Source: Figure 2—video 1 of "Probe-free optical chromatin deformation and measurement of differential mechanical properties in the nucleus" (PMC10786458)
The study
The authors scan a focused infrared laser (1455 nm, 1 kHz) along a line beside the nucleus of living cultured cells to create a steep local temperature gradient, and use imaging to probe the mechanical properties of the nuclear interior.

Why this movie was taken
It is the recording used for tracking features inside the nucleus and the nuclear outline. It shows one NIH-3T3 mouse fibroblast nucleus expressing GFP-H2b (grey; brighter means more labelled chromatin). Dark pockets are large organelles that exclude chromatin, such as nucleoli. Single panel, spinning-disk confocal, chamber at 36°C. The heating line lies along the bottom of the nucleus; stimulation lasts 10 s, with an average nuclear warming of about 2°C at the usual laser power. The general protocol is 20 s without stimulation, 10 s with, 30 s without; the exact onset in this file is not stated. Recorded at 4 fps, shown at 16 fps (4× real time); the file seems to repeat frames (about 222 distinct of 444). No printed clock or scale bar.

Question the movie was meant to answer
How do features inside the nucleus, and the nuclear outline, behave before, during and after the temperature stimulus?

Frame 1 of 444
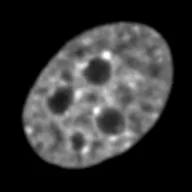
This fibroblast nucleus is in interphase. Its chromatin is decondensed through the interior and enclosed by a smooth, oval outline, with no sign of mitotic condensation. GFP-H2b sits in nucleosomes, so its brightness reports local chromatin density. The brightest spots are probably chromocentres, the clustered pericentromeric heterochromatin typical of mouse cells, and several press against the dark bodies, as heterochromatin is known to do around nucleoli. Three large, rounded pockets and a smaller one nearer the heated edge are most likely nucleoli, condensates of RNA and protein where ribosomes are made; their rounded shapes fit liquid-like bodies held by surface tension within chromatin. Fainter dark patches are probably chromatin-poor nucleoplasm.

In other work, chromatin behaves as a viscoelastic polymer network, crosslinked and tethered to the lamina, which stiffens the envelope. The laser line will impose a temperature gradient from one side, pushing on this material without touching it. How far chromatin and nucleoli move, whether the outline moves with them, and how completely they return will help separate elastic from viscous behaviour.

By the protocol this should be the unstimulated baseline. The even, convex outline and intact nucleoli show no obvious distortion, though one frame cannot reveal motion.

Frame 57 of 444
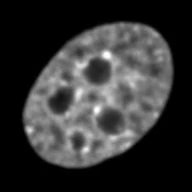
The nucleus appears to be still at rest. Over roughly the first 7 s its chromatin only jostles locally, and the nucleoli and outline stay almost fixed. The fine GFP-H2b texture between the nucleoli rearranges slightly, while the chromocentres beside the nucleoli keep their places. This is what a crosslinked, tethered polymer network would do: segments fluctuate over short distances, driven by thermal agitation and, in other work, partly by ATP-dependent activity, but their neighbours keep them from wandering. Some of the texture change could also come from chromatin moving slightly through the thin optical section.

The end of the nucleus around the leftmost nucleolus shows a very small inward shift, with its peripheral chromocentre and the nucleolus moving alongside the envelope. That suggests slight whole-nucleus drift or cytoskeletal tugging rather than internal deformation. With no sustained displacement relative to the heated edge, this interval gives the noise level against which a heating response must stand out.

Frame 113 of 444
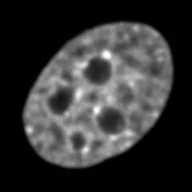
The nucleus is still at rest about 14 s in, which fits the protocol's 20 s unstimulated period. The nucleoli and the chromocentres around them hold their spacing, and the envelope keeps its contour. The slight shift at the end near the leftmost nucleolus has not continued. What remains is a very slow creep of nucleoli, chromocentres and outline together, only about 0.1-0.2% of the nuclear diameter over these 7 s, so the whole nucleus is drifting rather than deforming.

Only the finer chromatin keeps remodelling: beneath the nucleolus nearest the heated side, the dense chromatin now resolves into more distinct clumps, and the chromatin-poor patch above that nucleolus, toward the nuclear centre, has become paler and less sharply defined. These changes share no direction, as expected if local chromatin domains fluctuate, or move slightly through the optical section, while the larger bodies stay caged by the surrounding network. Heating should instead appear as coordinated displacement, graded with distance from the laser line.

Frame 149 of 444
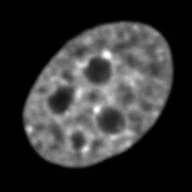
The nucleus appears to be still at rest about 18.6 s in, just short of the protocol's nominal 20 s onset. Its nucleoli and chromocentres keep their arrangement and the envelope keeps its contour. The lower chromocentres and nearby envelope sit only marginally farther from the heating line, a shift too small to separate from baseline drift.

The clearest changes are local. The chromocentre beside the leftmost nucleolus dims gradually while staying in place, more likely because it tilts or moves slightly out of the optical section than because its heterochromatin decompacts within seconds. The nucleolus's adjoining corner reaches slightly farther toward it, perhaps as the surrounding chromatin yields or the section cuts the body differently. Beneath the nucleolus nearest the heated side, the dense clumps now join into a more continuous band. Such independent changes fit a chromatin network that is locally mobile but holds its large-scale arrangement, giving the reference positions for any heating response.

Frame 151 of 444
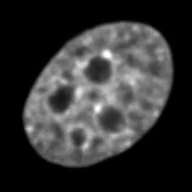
Heating appears to have begun: within 0.25 s the chromatin moves inward from the heated edge, in the coordinated, graded way missing from the baseline. The small nucleolus nearest that edge shifts by roughly a fifth of its width, and its chromocentre by slightly more. The next large nucleolus moves a bit over a third as far, and the farthest one barely moves. The nearby envelope retreats much less, by no more than about half a percent of the nuclear diameter, so the interior is deforming rather than the whole nucleus being carried along.

Chromatin signal at the heated edge falls by almost a quarter, while a chromatin-poor tail extends from the small nucleolus toward the envelope. Warming also weakens GFP fluorescence, but the signal of the whole nucleus falls by only about 1%, and the far side brightens by a few percent. Most of the change is therefore probably chromatin being displaced, although the edge itself is warmed more than the average. The driving force is probably thermophoresis, chromatin drifting down the temperature gradient; thermal expansion from 2°C would be far too small. Such coupled motion fits a connected chromatin gel dragging its nucleoli along.

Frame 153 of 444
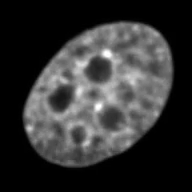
The heated chromatin is still flowing inward and has not reached a new balance. Over another 0.25 s the small nucleolus and its chromocentre move roughly a further sixth of the nucleolus's width away from the heating line, nearly as far as in the previous step. The next large nucleolus and its chromocentre move about half as far and the farthest ones only slightly, so the network is being compressed between the nucleoli and stretched behind the small one.

The envelope by the heating line now stays almost fixed. Chromatin just inside it thins into a broader, dimmer band, leaving a slightly brighter rim, perhaps lamina-tethered chromatin that cannot follow. Warming alone would not displace the nucleoli, although it may add to the dimming.

If the gradient forms quickly, as small heated volumes usually allow, this continued motion suggests that viscous drag, or fluid seeping through the chromatin mesh, delays an elastic response. A later plateau would support that; steady motion would favour flow.

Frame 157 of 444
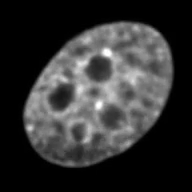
The heated chromatin is still moving inward about 1 s into the response, but it is slowing. The small nucleolus advances a little over a fifth of its width, now over 0.5 s, about two-thirds of its earlier speed, with the two halves of that step nearly equal. The next large nucleolus and its chromocentre move roughly half to two-thirds as far, and the farthest about a third, so strain is probably spreading through the connected network. This deceleration favours a damped elastic response over steady flow, though a plateau is not yet established.

Behind the moving chromatin, the depleted zone broadens and darkens, while a thin brighter rim stays with the nearly stationary envelope, as does the peripheral chromocentre near the leftmost nucleolus. That contrast supports lamina tethering and real local thinning, beyond thermal dimming of GFP. The small nucleolus now tapers toward the heated edge, and its chromocentre lies stretched along its flank; the surrounding chromatin is probably deforming this soft condensate, although sectioning could contribute.

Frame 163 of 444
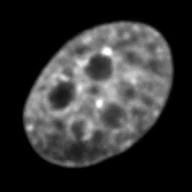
The chromatin is still creeping inward about 1.6 s into the response, and the strain now reaches further across the nucleus. Over 0.75 s the small nucleolus moves roughly another fifth of its width, somewhat more slowly than before and without the initial burst. The large nucleoli and their chromocentres move about half as far, including the farthest one, which had lagged well behind. Motion is becoming more even across the interior, as expected if the push on heated chromatin spreads through a connected network with viscous drag.

The envelope and the chromatin spots along it hardly move, so the interior is shifting within a nearly fixed boundary. Near the heated side, the depleted zone deepens beneath the small nucleolus and the adjoining pocket darkens, probably because chromatin leaves faster than tethered chromatin at the rim can follow. The small nucleolus remains tapered toward the heat. With no plateau yet, a slow elastic approach and continuing viscous creep both remain possible.

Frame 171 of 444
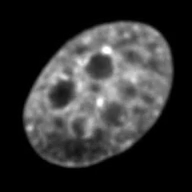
The heated chromatin is still creeping inward about 2.6 s into the response, but more slowly. Over 1 s the small nucleolus advances about a fifth of its width, roughly two-thirds of its previous speed, in small steps without a burst. The large nucleoli and their chromocentres move a little over half as far, including the farthest pair. This continued slowing favours a viscoelastic network approaching balance over steady flow, although it has not yet stopped.

The envelope stays almost fixed, as do the chromatin spots near the opposite side, so chromatin between them and the farthest nucleolus must be absorbing compression. GFP-H2b there is now nearly a fifth brighter than at rest, as expected if the network is being squeezed. At the heated side, the depleted zone widens and merges with the dark pocket beside the small nucleolus, leaving faint mottling that may be residual tethered chromatin. The large nucleolus nearer the heat has paled inside, perhaps because displaced chromatin lies over it or it is sliding partly out of the section. The dense chromatin flanking the small nucleolus is drawn into a straighter band along the direction of motion, and that nucleolus looks narrower, consistent with local stretching, though sectioning could contribute.

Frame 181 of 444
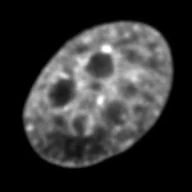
The heated chromatin is still creeping inward almost 4 s into the response, without a clear plateau. Over 1.25 s the small nucleolus advances about a sixth of its width, at roughly three-quarters of the rate of the previous second. The strong early slowing has therefore given way to a slow tail, as expected if a fast, damped elastic response is followed by viscous creep or by fluid draining slowly through the chromatin mesh.

The large nucleoli and the farthest chromocentre move a little over half as far, much as in the previous second, so the motion remains graded with distance from the heat. Because the opposite envelope and its chromatin spots stay put, the chromatin between must take up the compression, and GFP-H2b there is now about a fifth brighter than at rest. The farthest nucleolus looks more angular, perhaps because that chromatin presses on it unevenly.

At the heated side, the depleted zone darkens and its inner boundary sharpens, while the rim and faint strands remain, probably lamina-tethered chromatin.

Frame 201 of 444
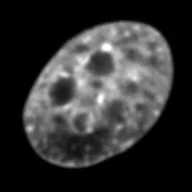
The heated chromatin is still creeping inward about 6.4 s into the response, with the heated side close to balance. Over 2.5 s the small nucleolus advances only about a seventh of its width, less than half the previous rate, and no burst or reversal interrupts the drift. This continued slowing fits a viscoelastic solid settling against elastic resistance better than steady flow, though very slow creep remains possible.

The large nucleolus nearer the heat now moves about as far as the small one, and the farthest nucleolus and its chromocentre about four-fifths as far, so much of the interior shifts together and the deep side is slowing least. The opposite envelope stays within half a percent of the nuclear diameter, leaving the chromatin in front of it to take up the compression; GFP-H2b there is now about a quarter brighter than at rest.

At the heated side, the depleted zone becomes more uniformly dark and spreads sideways, while the rim and faint strands persist, probably lamina-tethered. The small nucleolus loses some of its taper and chromatin closes around its base. Local stretching has probably eased, or the section now cuts it differently. Surface tension is an unlikely cause, because in human nuclei it rounds nucleoli over hours (PMC6879204).

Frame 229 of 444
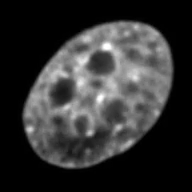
The laser has probably switched off: at about 28.25 s, some 9.5 s after onset, the chromatin begins springing back toward the heated edge. Before that the heated side was close to balance, with the small nucleolus creeping inward by less than a tenth of its width over 3 s. Its near-plateau supports elastic resistance over steady flow. The farthest nucleolus and its chromocentre were still advancing, somewhat further than the small nucleolus, so the deep network had not finished responding. Then, within 0.5 s, the small nucleolus recoils by roughly a quarter of its width and its chromocentre by a third.

The large nucleolus on the left follows about two-fifths as far, while the one nearer the heat and the farthest one have barely responded. The recoil thus starts near the heated edge, where the gradient was steepest, mirroring the onset; stored strain is probably relaxing first there. The envelope stays almost fixed.

Chromatin signal partly refills the depleted zone, although cooling also restores GFP fluorescence. GFP-H2b in front of the opposite envelope, which had reached nearly a third above rest, begins to dim as compression eases. The band flanking the small nucleolus loosens into a rounded chromocentre at its base, as expected if stretching eases. About four-fifths of the displacement remains, so full recovery is untested.

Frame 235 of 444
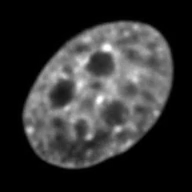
The displaced chromatin keeps recoiling toward the heated edge, and the relaxation has now spread through the interior. Over 0.75 s the small nucleolus and its chromocentre move back roughly a quarter of that nucleolus's width or slightly more. They return at an almost even pace, close to that of the inward motion at the same stage. Only the start of the recoil was gentler, at about 70% of the inward burst over the first 0.5 s. The large nucleoli move a little under half as far, now including the farthest one and its chromocentre, which had barely responded before. This near-to-far delay fits a connected network whose stored elastic strain is released against viscous drag, or as fluid seeps back through the mesh. The gentler start may mean that some stress dissipated during heating, or that cooling was gradual.

The envelope stays almost fixed, so the recoil is internal. The depleted zone shrinks and brightens as chromatin returns, with recovering GFP fluorescence probably contributing. The small nucleolus again tapers toward the heated edge, perhaps reshaped by chromatin flowing past it, or cut differently by the section. Substantial displacement remains, so recovery is still incomplete.

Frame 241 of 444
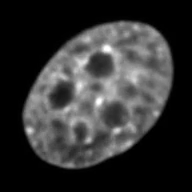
The displaced chromatin is still returning toward the heated edge at a nearly steady pace, about 2 s into the recoil. Over 0.75 s the small nucleolus and its chromocentre move back a little over a fifth of its width, only slightly less than in the previous interval. The small nucleolus has now regained about 55% of its inward displacement. The large nucleoli return about a third to two-fifths as far. The one on the left has regained about 45% of its own displacement, but the one nearer the heat and the farthest only about 30%. The deeper network is therefore unloading later than the region beside the heat, as expected of connected chromatin relaxing against viscous or fluid drag.

The envelope stays fixed. The depleted zone fills unevenly, breaking into separate dark patches with chromatin between them. That patchiness suggests chromatin really is returning, because recovering GFP fluorescence alone would brighten the zone more smoothly. The small nucleolus looks more evenly oval, perhaps as its surroundings stretch less. Without a visible stop, any permanent viscous displacement remains unknown.

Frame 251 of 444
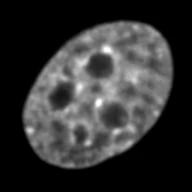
The displaced chromatin is still returning toward the heated edge a little over 3 s into the recoil, but the return is now slowing. Over 1.25 s the small nucleolus and its chromocentre move back roughly a fifth of its width, a little under half the previous rate, in steps that shrink through the interval. The large nucleoli move a little under half as far, and the farthest pair nearly keeps pace with them. The far side is therefore still unloading, and motion is somewhat more even across the interior. This slowing mirrors the inward phase, as expected of a network whose driving elastic stress dwindles as it relaxes against viscous or fluid drag.

The envelope and its chromatin spots stay fixed. The separate dark patches beneath the small nucleolus fade into finer mottling as chromatin refills the depleted zone, while the pocket beside that nucleolus stays chromatin-poor. Because the return is unfinished, any permanent displacement remains unknown.

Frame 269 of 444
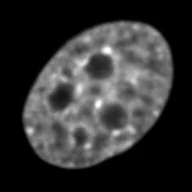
The displaced chromatin is still relaxing toward the heated edge about 5.3 s into the recoil, in a slow tail without reversal. Over 2.25 s the small nucleolus and its chromocentre return by roughly a fifth of its width, a little over half the previous rate. The small nucleolus has now recovered about four-fifths of its inward displacement, so most of the strain beside the heat was stored elastically. The nearby large nucleoli move about two-fifths as far and the farthest chromocentre only about a third or less. The leftmost has recovered about two-thirds of its displacement and the other large ones about half, so deep chromatin relaxes more slowly. The slow tail fits the remaining stress dissipating against viscous drag, or fluid draining through the chromatin mesh.

The envelope and the chromatin spots along it stay fixed. GFP-H2b evens out further beneath the small nucleolus as chromatin refills the depleted zone, while the flanking pockets are still chromatin-poor, though shrinking. Whether the remaining gap closes or persists as viscous displacement is still open.

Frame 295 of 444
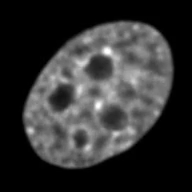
The displaced chromatin is still settling back toward the heated edge nearly 9 s into the recoil, now in a very slow tail. Over 3.25 s the small nucleolus and its chromocentre move only about a sixth of that nucleolus's width, around half the previous rate, without reversal. The large nucleoli move about half as far or less. The small nucleolus has recovered nearly all of its inward displacement, so elastic resistance outweighs permanent viscous flow beside the heat. The large nucleoli lag, with the leftmost about three-quarters recovered and the other two about 60%, so the deep network is still unloading or has flowed a little.

The pocket between the small nucleolus and the leftmost end, which has been refilling since the recoil began, shrinks further as GFP-H2b returns and approaches its resting size. The small nucleolus becomes more evenly oval, probably as its surroundings lose their stretch. The leftmost envelope and its chromocentre shift slightly inward together, no more than in the baseline, which suggests slight whole-nucleus movement rather than recoil.

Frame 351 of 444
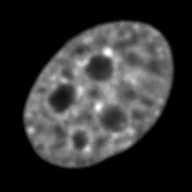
The chromatin beside the heat has come to rest about 16 s into the recoil. Over 7 s the small nucleolus and its chromocentre settle only about a tenth of that nucleolus's width further toward the heated edge, mostly in the first half, then hold almost still. The small nucleolus's inward displacement is recovered within measurement error. A plateau at the starting position supports a mostly elastic chromatin network there, slowed by viscous or fluid drag, over irreversible flow.

The deeper chromatin is less fully restored. The large nucleoli and their chromocentres still settle, some by about as much as the small nucleolus, and remain a fifth to a third of their displacement away from where they started. The nuclear outline creeps slightly the other way, away from the heat, by under half a percent of the nuclear diameter, so drift of the whole nucleus cannot explain this settling. The deep chromatin is probably releasing its last compression more slowly.

GFP-H2b becomes more even beside and beneath the small nucleolus, and the mottling in the formerly depleted zone fades, so local chromatin density is also recovering.

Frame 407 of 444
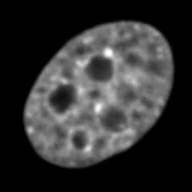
The chromatin has essentially come to rest, about 23 s into the recoil. Over 7 s the small nucleolus and the chromocentre at its base hold position, so the region that moved most under heating has reached its plateau. The farthest nucleolus with its chromocentre, and the large nucleolus nearer the heat with its own, still settle toward the heated edge, but by only around a fifteenth of the small nucleolus's width or less, barely above baseline jostling. Because the small nucleolus does not join them, late unloading of the deep chromatin seems somewhat likelier than drift of the whole interior, though local fluctuation could also explain it.

Only fine texture otherwise changes, as at baseline: the dense band beneath that nearer large nucleolus becomes more diffuse while its interior pales, and the peripheral chromocentre at the leftmost end dims in place, probably from small movements through the optical section. The envelope keeps its contour. Recovery is complete within error beside the heat, while the large nucleoli still sit slightly inward of their resting positions, by 1-2% of the nuclear diameter.

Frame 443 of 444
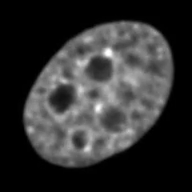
The chromatin is at rest about 27 s into the recoil. Over the last 4.5 s the small nucleolus, the large nucleoli and their chromocentres hold their places within baseline jostling, and the envelope keeps its contour. The slight settling of the deep chromocentres has not continued, so it was either the end of their unloading or a local fluctuation.

Only local texture still changes: a faint chromatin patch at the heat-facing margin of the nearer large nucleolus fades, and the small nucleolus's inner flank becomes paler. Both probably reflect chromatin or nucleolar edges moving slightly through the optical section.

Across the movie, heating displaced the interior within a nearly fixed envelope; the displacement slowed and then reversed, fully beside the heat and by about three-quarters or more for the large nucleoli. That supports a mainly elastic, connected chromatin network with damped relaxation. The remaining offset of the deep bodies, about 1% of the nuclear diameter once drift of the outline is allowed for, is no larger than the wander of features in an unstimulated nucleus of the same study over a similar time, so it is not proof of permanent flow. These frames cannot separate viscous drag from fluid seepage, or confirm thermophoresis as the driving force.

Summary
Chromatin in this interphase nucleus behaves as a connected, damped, mainly elastic network that carries its nucleoli with it. For about 18.6 s, fine GFP-H2b texture jostles while nucleoli and chromocentres hold their places, apart from a drift of the whole nucleus by half a percent of its diameter. Heating begins at about 18.75 s. Chromatin near the laser line moves inward first and fastest, and motion then spreads to the far nucleoli. By about 25–28 s the heated side is near a plateau while the far side still creeps. The small nucleolus has then moved about 1.4 times its width and the large ones about half as far. A chromatin-depleted zone opens behind them, a thin rim, probably lamina-tethered, stays with the nearly fixed envelope, and GFP-H2b on the far side rises by nearly a third, as compression should produce. At about 28.25 s the near side recoils, then the deeper chromatin. The small nucleolus is back within about 16 s; the large ones recover about three-quarters or more by the end. Thermophoresis is the likely driving force, though this movie cannot confirm it.

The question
The movie answers this clearly in outline and largely in detail. Before heating (frames 1–149), internal features fluctuate locally. During heating (151–226), they move away from the heated side, with displacement graded by distance and slowing over time (153, 201). Afterwards (227–443), they return, quickly and then slowly (251, 443). The outline moves by only about 1% of the nuclear diameter, against about 12% for the small nucleolus, so the interior deforms within it. The small nucleolus regains its position along the gradient. The large nucleoli stay slightly inward, by about a tenth to a fifth of their displacement after allowing for drift of the outline. Features in an unstimulated nucleus of the same study wander as much, so this offset is not proof of permanent flow.

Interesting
1. Faint strands and spots persist in the depleted zone, next to the bright rim (201). They may be chromatin tethered to the lamina, or above and below the focal plane. I am moderately confident of tethering at the rim, less so for the strands. Labelling lamina-associated domains and depleting lamin A or LBR would test this.

2. The farthest nucleolus becomes more angular under compression and largely regains its shape within about 5 s of recoil (149, 201, 269). In human nuclei, surface tension rounds nucleoli over hours (PMC6879204), so the surrounding chromatin probably imposes and releases this shape. In another stimulated nucleus of the same study nucleoli barely moved although the heated side thinned, so being carried along is not universal. Fast 3D imaging with a nucleolar marker such as NPM1 would help.

3. Deep chromatin relaxes more slowly than chromatin beside the heat: at 5 s into recoil the small nucleolus has recovered about 83% and two of the large ones about half (269). The recoil also starts at about 70% of the inward burst, then matches the inward pace. Slow spreading through a polymer mesh or fluid seepage would give the lag; gradual cooling or stress dissipated through transient crosslinks could soften the start. In other work a single pulled locus behaved as a mobile polymer rather than an immobile crosslinked object (PMC10416959), so strong crosslinking should not be assumed. Varying pulse length, measuring temperature decay and depleting ATP or cohesin would separate these.

